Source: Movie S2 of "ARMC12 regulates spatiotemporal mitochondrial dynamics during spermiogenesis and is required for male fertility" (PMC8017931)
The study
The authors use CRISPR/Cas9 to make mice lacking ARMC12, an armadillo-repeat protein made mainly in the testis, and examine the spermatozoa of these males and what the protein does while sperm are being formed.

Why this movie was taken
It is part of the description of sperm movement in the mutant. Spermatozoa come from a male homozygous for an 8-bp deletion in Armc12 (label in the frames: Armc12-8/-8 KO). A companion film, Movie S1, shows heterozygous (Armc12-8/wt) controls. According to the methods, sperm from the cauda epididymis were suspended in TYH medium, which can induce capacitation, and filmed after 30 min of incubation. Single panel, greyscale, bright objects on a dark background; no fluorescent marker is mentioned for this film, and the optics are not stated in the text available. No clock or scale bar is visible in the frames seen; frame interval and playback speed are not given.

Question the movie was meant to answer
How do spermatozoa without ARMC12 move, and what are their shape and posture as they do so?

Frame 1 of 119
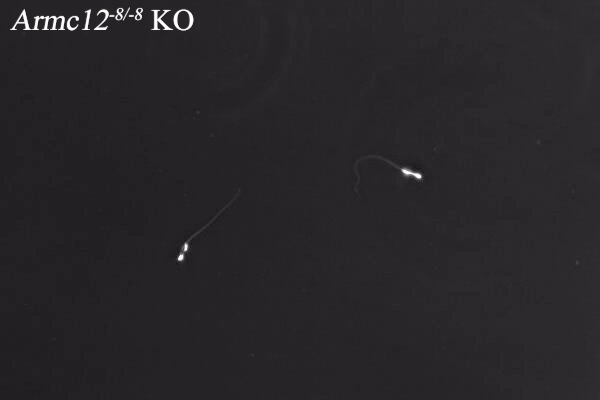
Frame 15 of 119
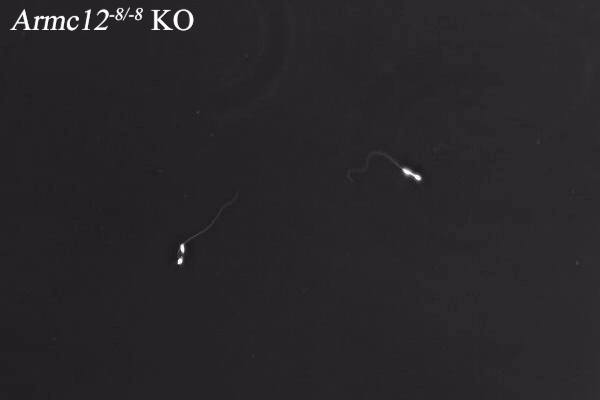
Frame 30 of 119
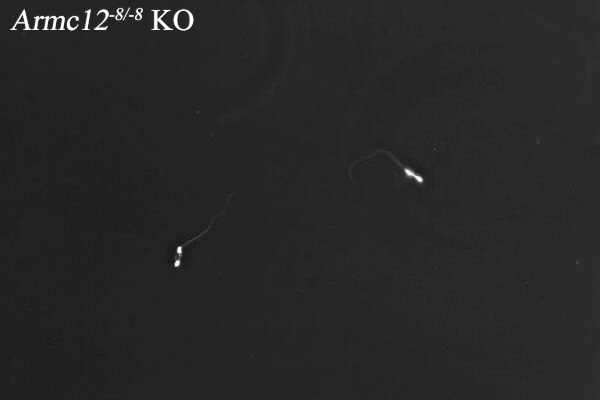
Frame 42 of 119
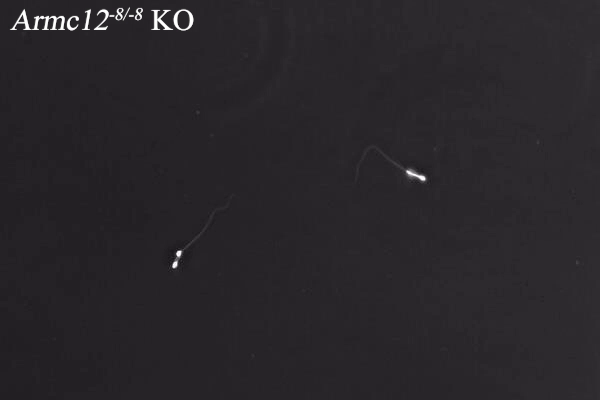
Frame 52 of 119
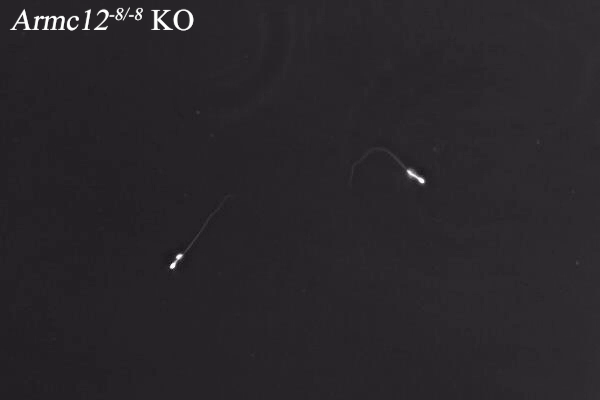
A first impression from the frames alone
Waves run in the distal half of the flagellum while the front end hardly responds. In the frames, distal bends reach the tip again and again in both cells. The front end and the flagellum behind it keep one curve for many ripples and change only slowly. A sperm powered mainly from its midpiece would be expected to swing its head with each beat. Inference: the distal dyneins have ATP and can switch sides, while the midpiece is stiff, folded or locked. Two cells cannot show whether loss of the sheath causes this.

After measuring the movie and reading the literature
Mutant sperm beat only far down the tail
In five of five filmed mouse sperm lacking ARMC12 the front end and the first stretch of tail barely bend with each beat while the outer tail keeps beating, a pattern already measured in another mutant mouse whose sperm are folded like a hairpin.

The cause of this behaviour is untested here: no film separates a mechanical lock from lack of fuel, and an automatic test for a folded midpiece in the films did not separate genotypes.

A normal mouse sperm bends along its whole tail, midpiece included, so the head swings with each beat. The first reader noticed that two sperm without ARMC12 do not do this.

The observation holds. After dropping duplicated frames I traced ten cells in four films. In 5 of 5 null cells, two in Movie S2 and three in S4 (a second null allele; one traced for half the film), the front and the tail next to it change direction by only about 1-5 degrees at beat frequency, and the angle grows only 24-42 pixels further out. In 5 of 5 heterozygous cells it is already large beside the front piece. Tail-to-front ratio is 5.1-12.4 in null and 1.0-3.3 in heterozygous cells, without overlap.

Some parts are weaker than first written. Clear base-to-tip waves are measured in 2 of 5 null cells; in S2 left the correlation is weak and two S4 cells cannot be tested. S2 right ripples little in mid-film. Fronts also turn or flex slowly. Only one null cell, S4_b, has outer-tail swings as large as heterozygotes, so only there is a small wave excluded as the reason for the quiet front.

The anatomy matters. In fixed null sperm the head lies beside the tail and the mitochondria lie ahead of it, in 2 of 2 in Fig. 1D and 2 of 2 in Fig. S5E. By eye, one of five filmed null cells shows two strands in its front piece. If the others are folded too, which is likely but inferred, the quiet stretch is mostly principal piece and not midpiece.

Free-floating mechanics gives close to the observed front rotation in three null and three heterozygous cells, partly through shared tracking error, so adhesion is not needed. Normal JC-1 staining leans against an energy failure but does not measure ATP.

The paper reports bent tails, normal percent motility, poor progression and heads not kept at the apex, with no regional waveform in the passages and figures seen. The nearest known result is Odf4-null sperm: hairpin tail, midpiece beat zero, principal piece active. Ccdc112-null sperm with sheath defects have stiff midpieces. What is left as new is the gene, and perhaps the reach of the quiet zone. It needs many cells, faster filming and a midpiece marker.

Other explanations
1. Front stuck to glass. Against: fronts move 10-46 px net while the well-defined specks shift under about 1 px, weak ones up to 3 px; free-cell mechanics accounts for the front rotation in the 3 null cells computed. Light surface drag not excluded. 5%.
2. Midpiece short of ATP. For: Odf4-null sperm lose AK1/AK2, have an immotile midpiece and swim after demembranation and ATP; but the droplet is lost and the tail straightens at that step, so energy and shape stay mixed. Against: JC-1 ratio equal to control in Armc12 null, which reports membrane potential, not ATP. 25%, possibly a contributor.
3. Unfolded but stiff midpiece, as in Ccdc112 null. Against: fixed images, 4 of 4 folded. For: the fold is not resolved in 4 of 5 null cells in the films. 15%.
4. Tracking or saturation artefact. Against: the same code finds 25.7-39.5 deg swings in equally bright heterozygous fronts. 2%.
5. Small or fast outer waves move any front little. Plausible for S2 left, S4_a and S4_c. Against in S4_b only (1 of 5): tail SD of 43 deg, above the five heterozygotes with the 9-frame window, with a front of 3.5 deg.

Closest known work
Nearest: PMC9941515 (Odf4 null, opened by passages). Same: hairpin flagellum, midpiece beat 0 while the principal piece beats (7.8 and 10.8 per second at two points after capacitation in TYH). Differs: other gene, retained cytoplasmic droplet. Left as new: the gene (ARMC12), and possibly how far the quiet zone reaches.
PMC12218091 (Ccdc112 null, opened by passages): sheath defect, 88% of midpieces stiff against 22% in wild type; principal-piece amplitude also falls.
PMC5095606 (Slc22a14 null, opened by passages): hairpin at the midpiece-principal piece boundary; no regional waveform in passages read.
PMC6473107 (Gk2 null): ARMC12 partner; sheath defect precedes bending near the annulus; CASA only in passages read.
PMC7549768 (Tbc1d21 null): sheath and tail defects, low progressive motility.
PMC9126596 (Tulp2 null): midpiece bending or coiling, nearly immotile.

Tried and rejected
Automatic double-strand test for the fold: does not separate genotypes, so not used as support. Duplicate frames (removed). Blob axis in heterozygotes when the front curls (flips in S3_a); S1_c end cut after trace failure; S4_c after mid-film (defocus); S4_b last frames (tail crosses front). Beat-period comparison: null from about 4-5 frames (S2 left) to 11 (S4_b), S4_a near the sampling limit, heterozygotes 9-17; no claim. Wave direction as a claim for both S2 cells: weak in S2 left (r 0.36), so narrowed. Adhesion as the cause. 'Proximal flagellum = midpiece' (unlikely, given the folded fixed sperm). A fourth bright object at the edge of S4, under the label, was not traced. Search for human ARMC12 variants found nothing on ARMC12.

